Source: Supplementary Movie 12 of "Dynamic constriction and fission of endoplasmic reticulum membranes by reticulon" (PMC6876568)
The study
The authors examine how reticulon, a membrane protein of the endoplasmic reticulum (ER), affects ER membranes. They use Drosophila mutants, COS-7 cells and a cell-free system in which purified Drosophila reticulon (Rtnl1) is put into artificial lipid membranes.

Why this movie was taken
It belongs to the cell-free experiments, where thin lipid tubes (nanotubes) stand in for ER tubules. No cells are present. A nanotube is pulled from a membrane reservoir containing Rtnl1. In this set-up, the reservoir membrane is on a bead, and a 2 µm streptavidin-coated bead held on a glass micropipette tip draws out the tube. Single grey-scale panel from fluorescence microscopy; the signal is most likely the red membrane lipid dye Rh-DOPE (not stated for this movie). Protein/lipid ratio and pulling speed are not given for this movie, and the frames do not label which end is the reservoir or the pipette. Recorded at 30 frames/s; the printed clock runs from 0.00 to 0.87 s. Scale bar 3 µm.

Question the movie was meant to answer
What happens to the shape and brightness of an Rtnl1-containing membrane tube over time when it is pulled?

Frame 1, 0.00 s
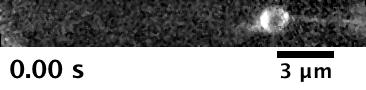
The system is a minimal model of an ER tubule: a lipid bilayer containing purified Rtnl1, drawn from a bead-supported reservoir into a nanotube by a second, streptavidin-coated bead. In cells, reticulons are thought to insert hairpins like wedges into the cytoplasmic leaflet, favouring high curvature and so helping to keep ER tubules narrow. Pulling lengthens the tube, so lipid and protein must flow in from the reservoir. If supply lags behind, tension rises and the tube thins. The tube is probably narrower than the microscope can resolve, so its radius must be read from brightness. If the signal is the lipid dye, it reports membrane area per unit length and not Rtnl1 itself. The experiment asks whether an Rtnl1 tube under pull stays uniform, constricts locally or breaks.

At 0.00 s, membrane surrounds a round body about 1.5 µm across, seen as a bright rim with a darker centre, roughly the size expected of the pulling bead, though a vesicle or membrane blob is possible. From the side opposite its thickest rim, a thread runs 3 to 4 µm to a diffuse glow at the field edge; this is probably a tube already under way, joining the two ends. The thread is dim beside the body but clearly above background, so it can serve as the starting brightness; one moment cannot show constriction or extension. A weak glow at the opposite edge remains unidentified.

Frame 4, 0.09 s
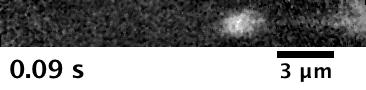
The pull begins in this interval, putting the Rtnl1 membrane under sudden extension. The membrane-coated body stays put until about 0.03 s, then moves away from the glow at the far end of the thread, by less than half a micrometre by 0.06 s and a further 1.1 µm by 0.09 s, reaching roughly 35 µm/s. This supports it being the pulling bead, with the reservoir probably at that opposite edge. Its rim blurs into a dim patch through motion and perhaps defocus, so the fading does not mean membrane was lost.

The tube survives this start: the thread still joins the ends, now 1 to 1.5 µm longer, so it must be drawing in lipid and Rtnl1 within about 60 ms. Its brightness has fallen to roughly half of that at 0.00 s, as thinning under sudden stretch would give. However, part of that loss came before the body moved, so focus and the nearby glow account for some of it. Rtnl1 tubes are reported to resist being drawn out more than lipid alone (PMC12778047), so lipid supply could lag at this speed, but nothing here measures that drag. The weak glow at the opposite edge has also faded and remains unexplained.

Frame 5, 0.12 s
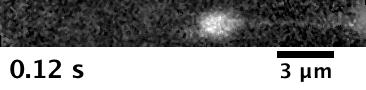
The tube is holding through the first stretch: a faint thread spans the roughly 5 to 6 µm between the moving body and the far glow without a resolved gap. The body travels another 1 to 1.2 µm, about 35 µm/s, so it is no longer clearly accelerating and the tube is being drawn at a roughly steady, fast rate.

This step lengthens the tube by about a quarter. With no new membrane entering, its radius and brightness would have to fall by roughly a fifth; inflow of lipid and Rtnl1 from the reservoir would offset that. The thread is about as bright as at 0.09 s, which leans toward inflow, though one noisy step cannot exclude modest thinning, and no local constriction is resolved. The body trails a dimmer taper toward the thread, perhaps membrane funnelling into the tube, though motion blur could produce the same shape.

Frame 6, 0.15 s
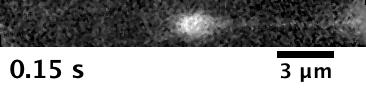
The Rtnl1 tube is still holding under fast extension and is probably being fed with membrane as it grows. The body moves about 1.2 µm farther from the far glow in roughly 30 ms, still near 35 to 40 µm/s, and a faint, straight thread now spans about 7 µm between them. Its straightness fits a tube under tension.

If membrane area were fixed, this step would dim the thread by roughly 15%. It looks scarcely dimmer, which argues against severe starvation and suggests that lipid, and presumably Rtnl1, is flowing in. But the far glow also brightens and broadens inward, so better focus could be hiding some thinning. That glow may be reservoir membrane being drawn toward the tube mouth. The short taper behind the body persists, still inseparable from motion blur, and no local constriction stands out above the noise.

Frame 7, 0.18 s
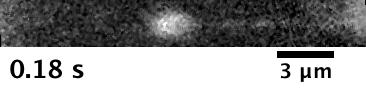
The Rtnl1 tube is still being drawn out at an almost unchanged rate, and its membrane may be starting to distribute unevenly along its length. The body moves about 1.2 µm farther from the far glow, again near 35 to 40 µm/s, leaving roughly 8 µm between them. The thread now looks patchy: a short stretch near mid-tube is brighter, the part nearer the body keeps about its previous brightness, and the last 2 to 3 µm toward the far glow is dimmer.

If this persists, the brighter stretch would hold more membrane per unit length, so the tube would be wider there and narrower toward the reservoir side. Rtnl1 could favour this by resisting lipid flow, so that fast stretching thins some stretches before membrane can refill them. However, the pattern has appeared in a single frame, so noise or slight focus changes could also explain it. Neither constriction nor breakage is established. The weak glow at the opposite edge has returned, its source still unclear.

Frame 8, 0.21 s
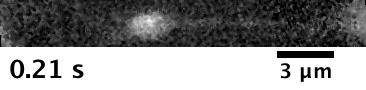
The Rtnl1 tube is still being stretched at about the same fast pace, with no sign yet of a stable constriction or break. The body moves another 1.2 µm from the far glow, again 35 to 40 µm/s, leaving roughly 9 to 9.5 µm for the tube to span.

The brighter mid-tube stretch has faded, weakening the earlier suggestion of lasting uneven membrane distribution. The thread now has an almost even brightness for about 6 µm behind the body and is weakest in the last 2 µm before the far glow, where it nears the noise.

At fixed membrane area, this step would dim the tube by about 13%. The thread does dim slightly overall, so some thinning is plausible if Rtnl1 slows lipid resupply, strongest toward the reservoir side, but the body and far glow dim too, so defocus may account for part of it.

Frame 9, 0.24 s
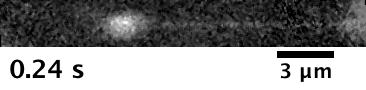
The Rtnl1 tube survives another fast stretch and is probably still being supplied with membrane. The body moves 1.3 to 1.4 µm farther from the far glow, near 40 µm/s, so the tube now spans roughly 10 to 11 µm, about three times its starting length. A straight, faint thread can be followed from the body past mid-tube and, with one weak stretch, on to the far glow, so the dim far end of the last frame was not a break.

Inflow is the best explanation for how little the tube has dimmed. Since 0.09 s its length has more than doubled, which at fixed membrane area would cut brightness per unit length by more than half, yet it has lost only about a quarter. Reservoir lipid, presumably carrying Rtnl1, must be filling most of the new length, with mild thinning possible. The body also looks brighter at its centre, so better focus may hide some narrowing. No stable constriction or break is resolved.

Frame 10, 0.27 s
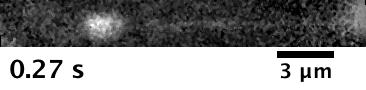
The Rtnl1 tube keeps lengthening under an almost constant pull, and its membrane still reaches the far glow. The body moves another 1.0 to 1.2 µm, leaving roughly 11 to 12 µm to span. The thread is brightest near mid-tube, about 6 µm behind the body, and weaker on either side. The half toward the far glow is somewhat dimmer but remains above background along most of its length.

At fixed area, this step alone would dim the tube by only about 10%, and no overall dimming is apparent, so inflow of membrane still seems to keep pace. The brighter middle could be a wider stretch carrying more membrane, with narrower tube on both sides, and Rtnl1 might favour that by slowing lipid redistribution. At this signal a tube slightly tilted through focus would look similar. Neither a discrete constriction nor a break can be identified.

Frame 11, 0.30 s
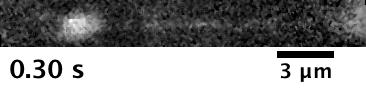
The Rtnl1 tube is still lengthening at a similar pace, and part of its membrane may be moving along with the pulling bead. The body advances another 1.2 µm, 35 to 40 µm/s, leaving roughly 12 to 13 µm to span. Two faint brighter stretches, about 4 and 6 µm behind the body, appear to have shifted the same way by about 0.9 to 1.3 µm, roughly keeping their spacing from it.

If these are the same pieces of tube, the half near the body is being carried along with little stretching, and most new length is being added toward the far glow, by inflow of reservoir membrane, thinning there, or both. The thread can still be followed well past mid-tube; only the last 3 µm or so before the far glow is weak. That end has been the dimmer one in most frames since 0.18 s, although the glow broadens again, which slightly favours a narrower tube over defocus. Rtnl1 slowing membrane flow could contribute, but neither a constriction nor a break is established.

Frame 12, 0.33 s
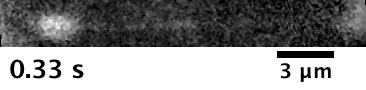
The Rtnl1 tube now dims on its far side while the half near the pulling bead holds its brightness. The body moves about another 1.2 µm, still 35 to 40 µm/s, leaving roughly 14 µm to span. The far half falls to about half its brightness of 30 ms earlier and becomes hard to separate from noise, although this step alone would dim an evenly stretched tube of fixed area by less than a tenth. Such uneven loss fits thinning concentrated on the reservoir side, as expected if lipid enters too slowly there; Rtnl1 drag on flow could be the reason. The far glow also weakens a little, so loss of focus may contribute.

The two faint brighter stretches move on by only about 0.6 to 0.7 µm, less than the body and close to what even stretching would give. They broaden and dim too, so this step does not support the idea that the near half is simply towed. No discrete constriction or break is visible.

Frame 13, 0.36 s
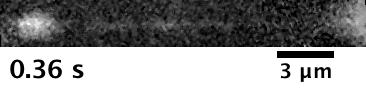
The Rtnl1 tube is still lengthening, with the extension concentrated toward the far glow. The body advances about 1.1 to 1.2 µm, again near 35 to 40 µm/s, leaving roughly 15 µm to span. The brighter stretch 6 to 7 µm behind it moves about 1.2 µm. Since 0.27 s that stretch has covered about 2.8 µm against 3.5 µm for the body, where even stretching would have given about 1.9 µm. The near part has therefore lengthened only slightly, while the far part has grown by roughly 40%.

The stretch now looks more compact and stands out from the thread on either side, as a wider segment between narrower ones would. Rtnl1 could favour this by slowing lipid flow, though one faint frame cannot establish it. Weak thread still shows beyond 10 µm behind the body and in places toward the far glow, so the far half is probably thin or out of focus rather than absent, and the tube probably still spans. The far glow brightens and broadens, but it has fluctuated before. No clear constriction or break is resolved.

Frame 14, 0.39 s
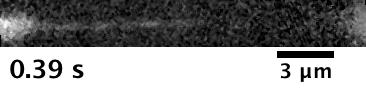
The Rtnl1 tube has probably just broken, while the bead is still pulling. The body advances about another 1.1 µm and begins to leave the field, putting roughly 16 µm between it and the far glow. The thread behind it is now clear and almost continuous for about 8 µm, but beyond that point the weak thread that still showed 30 ms earlier is gone, leaving background all the way to the glow. At the same time the bead-side part becomes about a third brighter, although stretching should have dimmed it. Loss of one part together with brightening of the other fits scission: the freed piece loses tension, shortens and widens.

The brighter stretch moves by only about 0.7 µm to lie about 7 µm behind the body, so this part was not just being towed. Thinning on the reservoir side, where extension had been concentrated, is a plausible cause, with Rtnl1 slowing lipid resupply. The break itself was not seen, and a far half too thin or too far out of focus to detect remains possible, since the far glow shrinks as well.

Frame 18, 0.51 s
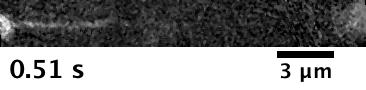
The break of the Rtnl1 tube is now very probable, and the piece still attached to the pulling bead is drawing back toward it. The bead halts by about 0.42 s, yet the thread goes on shortening: its visible end, about 8 µm behind the body at 0.39 s, lies about 6.4 µm away at 0.42 s and 5.1 to 5.3 µm away by 0.51 s, roughly 12 to 15 µm/s toward a stationary bead. Stopping the pull would not by itself bring in the end of an intact, taut tube. The remnant also brightens and looks slightly wavy, as expected if its membrane gathers into a shorter, wider, less tense tube.

No thread is resolved from this end to the far glow, and the scission itself was not seen. Local thinning, with Rtnl1 slowing lipid resupply, is a plausible cause. A thick segment retreating along a very thin, unresolved tube remains possible. Because weak thread still reached beyond mid-tube until 0.36 s, the stretch up to then probably acted on a joined tube and not on a piece already severed and towed.

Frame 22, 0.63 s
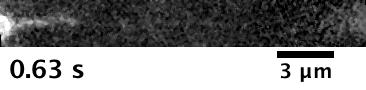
The severed Rtnl1 tube keeps shortening toward the pulling bead, which strengthens the case for scission. With the bead essentially still, the visible free end draws in from a little over 5 µm to about 3.5 µm away, at roughly 15 µm/s, a similar pace to before. The piece also bows and kinks, most clearly at 0.54 s, so it no longer carries the axial tension that kept the tube straight during the pull.

Shortening lowers the bending energy stored in a highly curved membrane, while drag from lipid flow and the surrounding fluid probably limits the speed. The membrane appears to stay in the piece: as it loses over a third of its length, it brightens by about as much, so its total signal hardly changes. That is what a closed tube of fixed area would do by widening, or by folding too finely to resolve. The bead's membrane also looks brighter by 0.63 s, but the remnant shows no matching loss, so focus explains this better than lipid draining into it. The end carries a compact bright spot at 0.57 s, perhaps membrane gathering at a resealed tip, but it is not distinct afterward. No matching stump is resolved at the far glow, so where and how Rtnl1 may have promoted the break remains unknown.

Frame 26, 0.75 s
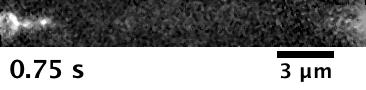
The severed Rtnl1 tube is finishing its retraction, gathering what remains into a short, lumpy piece attached to the pulling bead. The piece shortens only a little by 0.69 s, to about 3 µm, at roughly half to two-thirds of the earlier speed or less, and then more quickly to 1.5 to 2 µm by 0.75 s. Part of that late shortening comes from the bead shifting about 0.3 µm toward the free end.

By 0.75 s the remnant is no longer an even thread: a compact bright spot marks its tip and a second swelling lies near the bead, with dimmer membrane between. Lipid may be collecting at a resealed tip, and Rtnl1 could make the distribution uneven by slowing flow. A coiled or folded tube would look similar, and the pattern appears in one frame only.

Most of the membrane stays in the piece: its length has roughly halved since 0.63 s, but its total signal falls by only about a sixth. The bead's membrane is patchier and no brighter, so there is still no clear sign of lipid draining into it. The far glow brightens, but still shows no stump.

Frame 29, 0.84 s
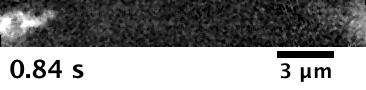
The severed Rtnl1 tube has nearly stopped shortening, and its remaining membrane is collecting at its base on the pulling bead. The free end stays about where it was, even drifting outward by perhaps 0.2 µm, while the bead moves back some 0.4 to 0.5 µm toward it. The small loss of length, to roughly 1.5 µm, therefore reflects bead movement more than recoil. That movement is probably the micropipette settling.

The bright spot I read as a resealed tip did not persist as a terminal bulb: it elongates at 0.78 s, the brightest membrane lies nearer the bead by 0.81 s, and by 0.84 s a thick, bright neck merges with the bead, ending in a dim, bent tail. Lipid moving toward the base or a collapsing, folded tube would explain this. The bead's rim also brightens, but the piece as a whole loses only about a tenth of its signal, so any drainage into the bead is small and better focus could account for the rim. The bent tail fits membrane no longer under tension, and the far glow still shows no matching stump.

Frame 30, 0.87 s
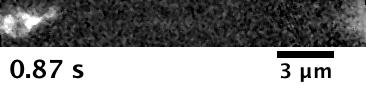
The severed Rtnl1 tube has almost finished collapsing onto the pulling bead, and its remaining membrane is pooling at the base. Over this last 30 ms the narrow bright neck becomes a compact wedge, with its base spreading from about 0.4 to nearly 1 µm along the bead's rim. The dim tail barely changes reach, and the bead shifts only 0.1 to 0.2 µm, so this is mainly membrane redistributing rather than further recoil. Lipid, presumably with Rtnl1, may be merging into the bead's membrane, though a folded tube settling there would look similar. The opposite rim dims, so lipid spreading around the whole bead is not supported.

Across the movie, the tube lengthened to about 15 to 16 µm while losing little brightness, dimmed most on its reservoir side from 0.33 s, then very probably broke between 0.36 and 0.39 s and recoiled. The recoiling piece shrank to about a sixth of its length while keeping over half of its signal, so it mostly widened or folded. Local constriction and slowed lipid resupply could explain the break, but scission was not resolved. A review reports that tubes of lipid alone did not sever under similar extension (PMC12778047). Without such a tube here, this movie alone cannot assign the break to Rtnl1. The far glow still shows no stump.

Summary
A lipid tube containing purified Rtnl1 stands in for an ER tubule. As the probable pulling bead moves away, the tube needs lipid and protein from the reservoir; if supply lags, tension rises and the tube narrows. From about 0.06 to 0.39 s the bead travels at roughly 35–40 µm/s, and the apparent span grows from about 4 to 16 µm. The tube stays faint and straight. From 0.09 to 0.30 s its length nearly triples while its brightness falls by only about a quarter, so membrane must be flowing in. From 0.33 s the half toward the reservoir dims strongly; it is last detected at 0.36 s and gone at 0.39 s, just as the bead-side piece brightens. By 0.42 s the bead has stopped, yet the end of that piece keeps drawing in, from 6.4 µm away to about 5.2 µm at 0.51 s and 3.5 µm at 0.63 s, while it brightens and bends as a severed tube losing tension would. From 0.75 to 0.87 s the remnant gathers into a wedge at the bead. Scission is therefore very probable, most likely between 0.36 and 0.39 s, although the break itself was never seen.

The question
The movie answers mostly. The pulled tube lengthens while remaining dim and straight (0.12–0.30 s), fades on its reservoir side (0.33–0.36 s), then very probably breaks (by 0.39 s). Its bead-attached piece shortens, brightens and bends (0.42–0.63 s), then collapses to a bright clump (0.75–0.87 s). The retraction is the clear part. Narrowing before the break is suggested by the fading far half, but focus may contribute and no discrete constriction is resolved. The site of scission is uncertain and no far stump appears. Brightness, probably from lipid dye, cannot give a radius here or show where Rtnl1 is. This movie has no protein-free tube, so it cannot assign the break to Rtnl1 alone. A review reports that tubes of lipid alone did not sever under similar extension (PMC12778047), and in another study bare tubes survived pulses near 20 µm/s (PMC5576516).

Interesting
First, the stretch appears uneven before the break. From 0.27 to 0.36 s a brighter stretch about 6–7 µm behind the bead moves almost with it, so the part nearer the reservoir lengthens by roughly 40% and then fades. By 0.42 s this stretch lies at the free end. It may mark the edge of a narrowed region. Confidence is low; faster, brighter two-colour imaging of lipid and labelled Rtnl1 would test it.

Second, the severed piece shrinks from about 8 to 1.5 µm but keeps over half of its signal, brightening as it shortens. It therefore mostly widens or folds, with little sign of lipid draining into the bead. Brightening is clear, the structure uncertain; longer imaging, photobleaching recovery and labelled Rtnl1 would help.

Third, the free end retracts at about 12–15 µm/s until 0.63 s and then irregularly. Rtnl1 might add drag to membrane flow; its overexpression is reported to slow tube retraction in cells (PMC12778047). Recoil across Rtnl1 doses and in protein-free tubes, cut by laser if necessary, would show this. In the study's second Rtnl1 tube (Supplementary Movie 13) the thread also disappears between two frames, leaving a brief stump at the far end, so a reservoir-side stump may simply be missed here.

